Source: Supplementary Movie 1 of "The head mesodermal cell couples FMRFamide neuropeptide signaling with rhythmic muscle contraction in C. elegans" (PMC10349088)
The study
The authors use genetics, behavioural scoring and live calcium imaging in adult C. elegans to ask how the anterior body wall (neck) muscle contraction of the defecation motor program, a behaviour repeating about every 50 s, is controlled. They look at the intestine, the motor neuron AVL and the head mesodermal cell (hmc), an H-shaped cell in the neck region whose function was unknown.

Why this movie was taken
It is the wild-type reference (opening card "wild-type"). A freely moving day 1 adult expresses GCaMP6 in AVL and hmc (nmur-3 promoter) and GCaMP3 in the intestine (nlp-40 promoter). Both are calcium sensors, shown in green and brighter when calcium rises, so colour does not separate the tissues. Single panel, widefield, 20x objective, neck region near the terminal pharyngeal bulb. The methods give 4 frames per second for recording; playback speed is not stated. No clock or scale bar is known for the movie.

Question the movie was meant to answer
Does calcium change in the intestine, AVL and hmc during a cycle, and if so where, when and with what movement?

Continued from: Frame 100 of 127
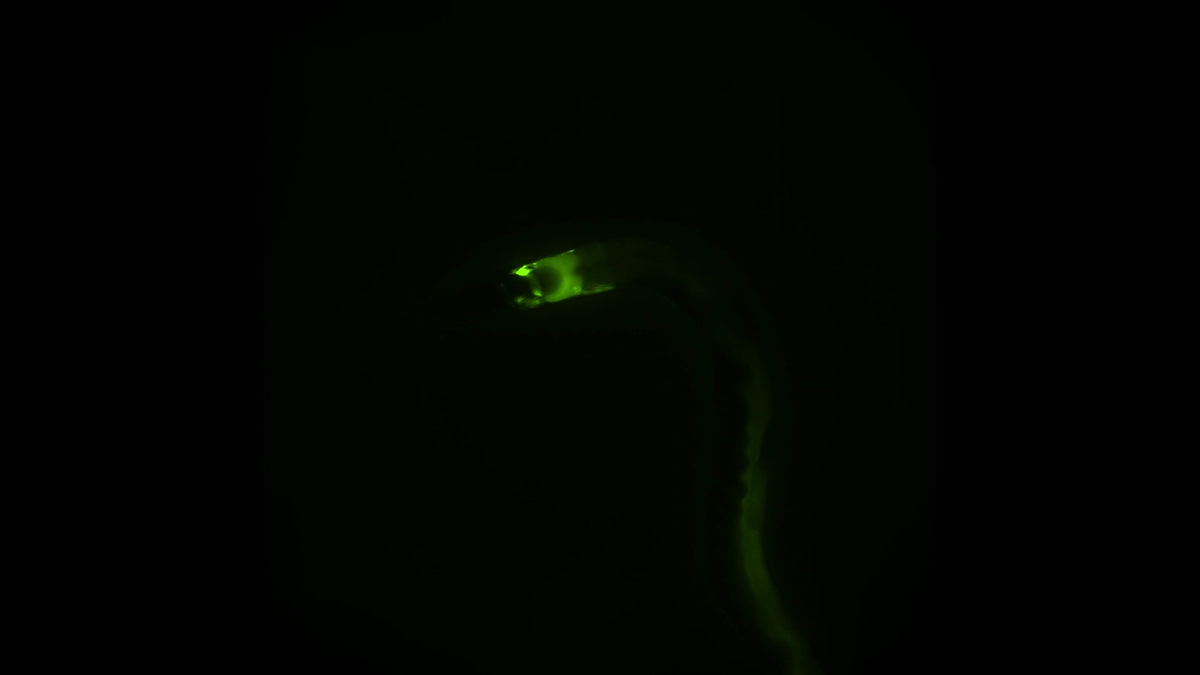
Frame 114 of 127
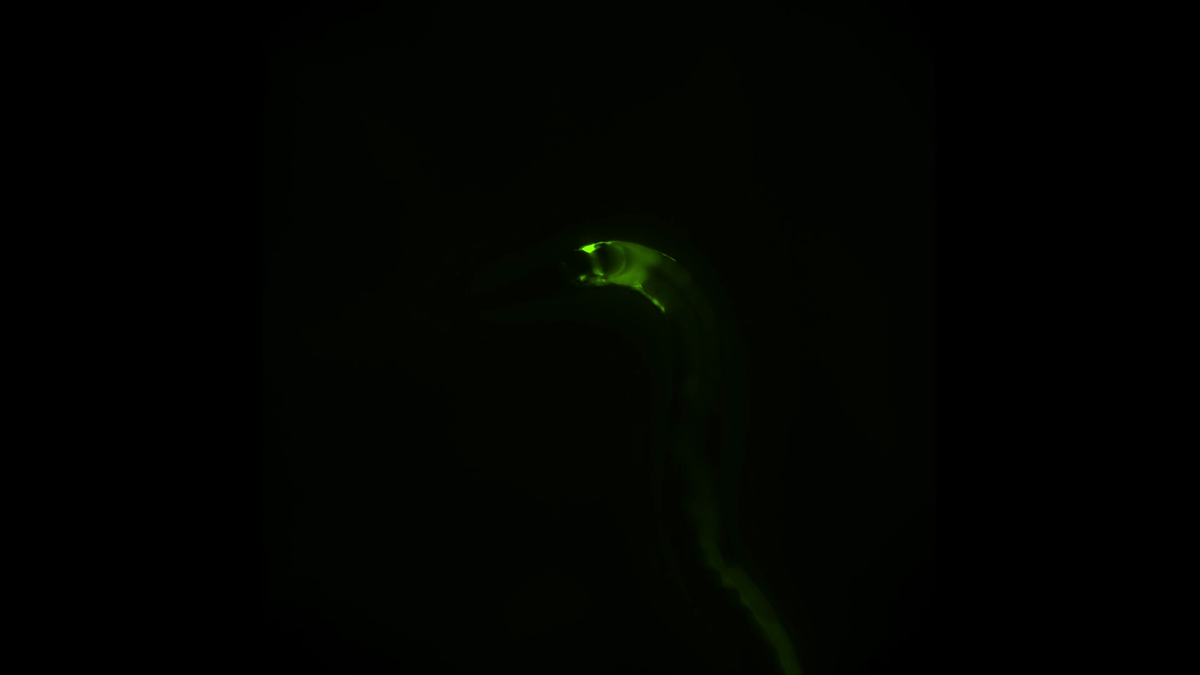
The hmc is still active as the worm reverses and its neck enters a bend, and the neck muscles may be starting to relax on one side. The distance from the hmc body to the tip of its posterior arm lengthens steadily along the outer, probably dorsal, edge, while the arm on the inner side keeps nearly the same length. Bending, rolling or more of the arm coming into focus could also do this, so relaxation of the whole neck is not shown.

The bend also clarifies the anatomy. Bright processes now extend behind the gut ring on both sides, and the band crossing in front of the ring persists. This fits the hmc's H shape, with arms along both body-wall edges. The inner process ends bluntly, as an arm would, with only a doubtful thread beyond it where AVL's axon should run.

The hmc body is still saturated at its core, but its bright area shrinks gradually by about a sixth, so a slow calcium decline may have begun; rolling could contribute. GCaMP in the mid-gut and the anterior ring dims further, consistent with continuing intestinal recovery, although the turn may contribute.

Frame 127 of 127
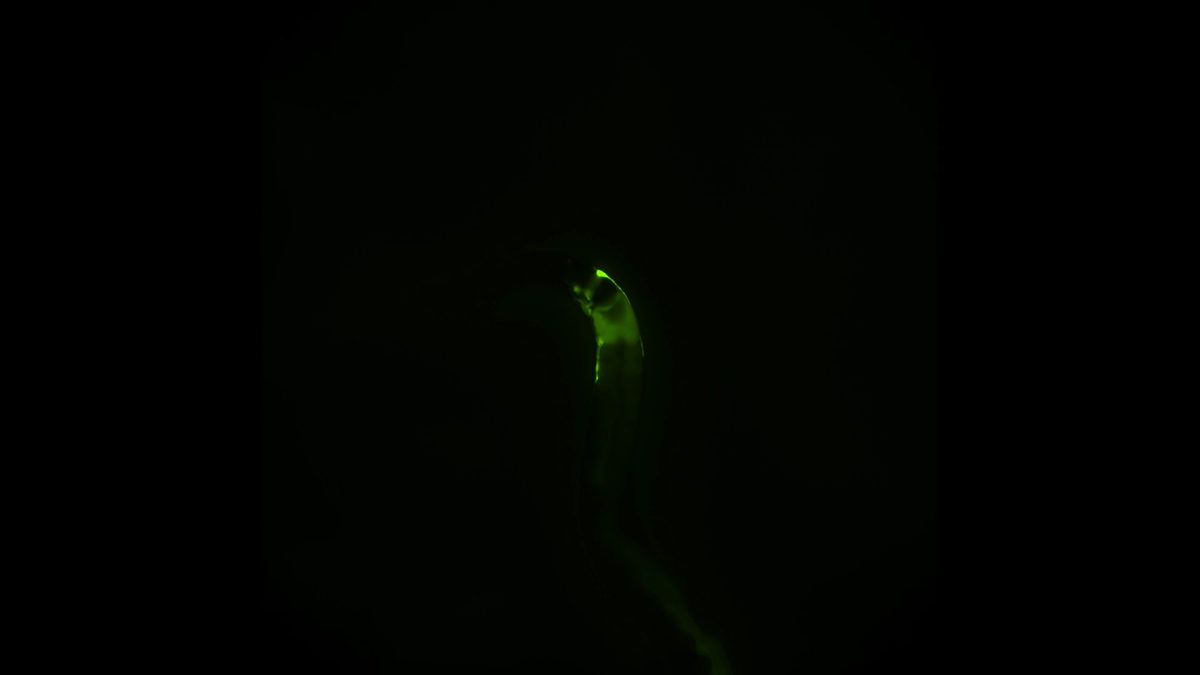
The neck muscles are probably relaxing as hmc activity declines, though the movie ends before either fully recovers. The hmc body's bright area shrinks by about a third while its edges stay sharp, and the band in front of the ring and the ventral arm become thinner or more beaded. This fits falling calcium better than blur, but rolling could contribute and the hmc core is still very bright.

As the worm backs up, the neck bend eases. The inner, ventral side lengthens slightly, as unbending predicts, yet the outer, dorsal side does not shorten in exchange, so modest relaxation on both sides is likely. A faint thread now continues past the blunt ventral arm, supporting AVL's axon there at low signal.

The mid-gut and hind gut dim further, leaving the intestine near its resting state, and the anterior ring ends dimmer than it began. Overall, intestinal calcium rose first. hmc calcium and AVL's axon then rose together as the neck began to shorten; the axon faded early, while the hmc outlasted the gut's peak. This is compatible with an hmc relay but does not show which of AVL and hmc came first, and expulsion was never resolved.

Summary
The *C. elegans* intestine times the defecation cycle. Other work shows that its calcium wave triggers posterior contraction through protons and releases NLP-40, which activates AVL. The file repeats each recorded image for two or three frames. If the images are 4 per second, 10 frames last about 1.1 s and the live part about 12 s.

The gut rose from about frame 37–40, starting just behind the anterior ring with one small spot near the tail. The posterior half caught up at 44–46, and the anterior ring peaked last, at about 55–58. The hind gut bunched at 46–51, probably from posterior contraction, then unfolded by 67–78 as the worm crept forward and the anterior gut dimmed. Between 76 and 78, hmc, its processes and a long ventral strand, probably AVL's axon, brightened together. The neck began to shorten at 78, clearly by 80, and held to at least 100. The worm backed up from 80. The axon faded by about 94, while hmc stayed bright and declined slowly from about 100 to 127, with hints of neck relaxation by 114. A plausible chain is intestine, AVL, hmc, then neck muscle.

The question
The movie answers it largely. Intestinal calcium rises first, about 3–4 s before the head cells if the images are 4 per second. Probable posterior contraction follows it closely (46–51). Calcium then rises in hmc beside the terminal bulb, in its arms and in its process around the pharynx (78–87), together with neck shortening: AVL comes about 15% closer to the gut behind the ring between 76 and 82. Focus alone cannot explain this, because the hmc body saturates and stays so. AVL's axon is absent before 78 and clearest at 82, and AVL's spot nearly doubles by 87–89, though neighbouring hmc signal may add to it. AVL and hmc begin within the same image, so their order is unresolved. One wild-type cycle shows timing, not causation. The companion mutant movies help: without FRPR-17, AVL spikes but hmc does not and the neck step is missing; without UNC-9, both spike but the neck step is missing. Expulsion was not seen.

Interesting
First, the gut rises front first here, although earlier work describes a wave from the posterior forward (PMC4657007). The companion *unc-54* worm also rises early at the front. Both ends may start nearly together. Confidence is moderate, because sensor level and focus differ along the gut. A calcium-insensitive reference marker in the same cells and faster imaging would test this. The anterior ring then falls below its starting signal, and it does so in the *frpr-17* worm too, so this fall needs neither hmc activity nor neck contraction; bleaching could contribute.

Second, hmc calcium outlasts AVL's axon signal and the authors' labels, staying high from 80 to about 114, nearly 4 s at 4 images per second. It also persists in the *unc-9* worm, which lacks the neck step, so contraction does not sustain it. It could hold the contraction, or indicator kinetics and saturation could exaggerate its length. I am fairly confident of the long signal, less so of its role. Faster voltage or calcium sensors, with brief optogenetic silencing of hmc during the plateau, would test it.

Third, the worm creeps forward until the spike and backs steadily from neck contraction onward. Reversals are known to be coupled to this cycle, but they usually peak between the posterior and neck steps and are suppressed during and after the neck step (PMC4657007). This worm's later, sustained backing is therefore unusual and may be coincidence. Confidence is low from one cycle. Scoring reversals over many cycles, with AVL or hmc silenced, would show whether they are coupled.

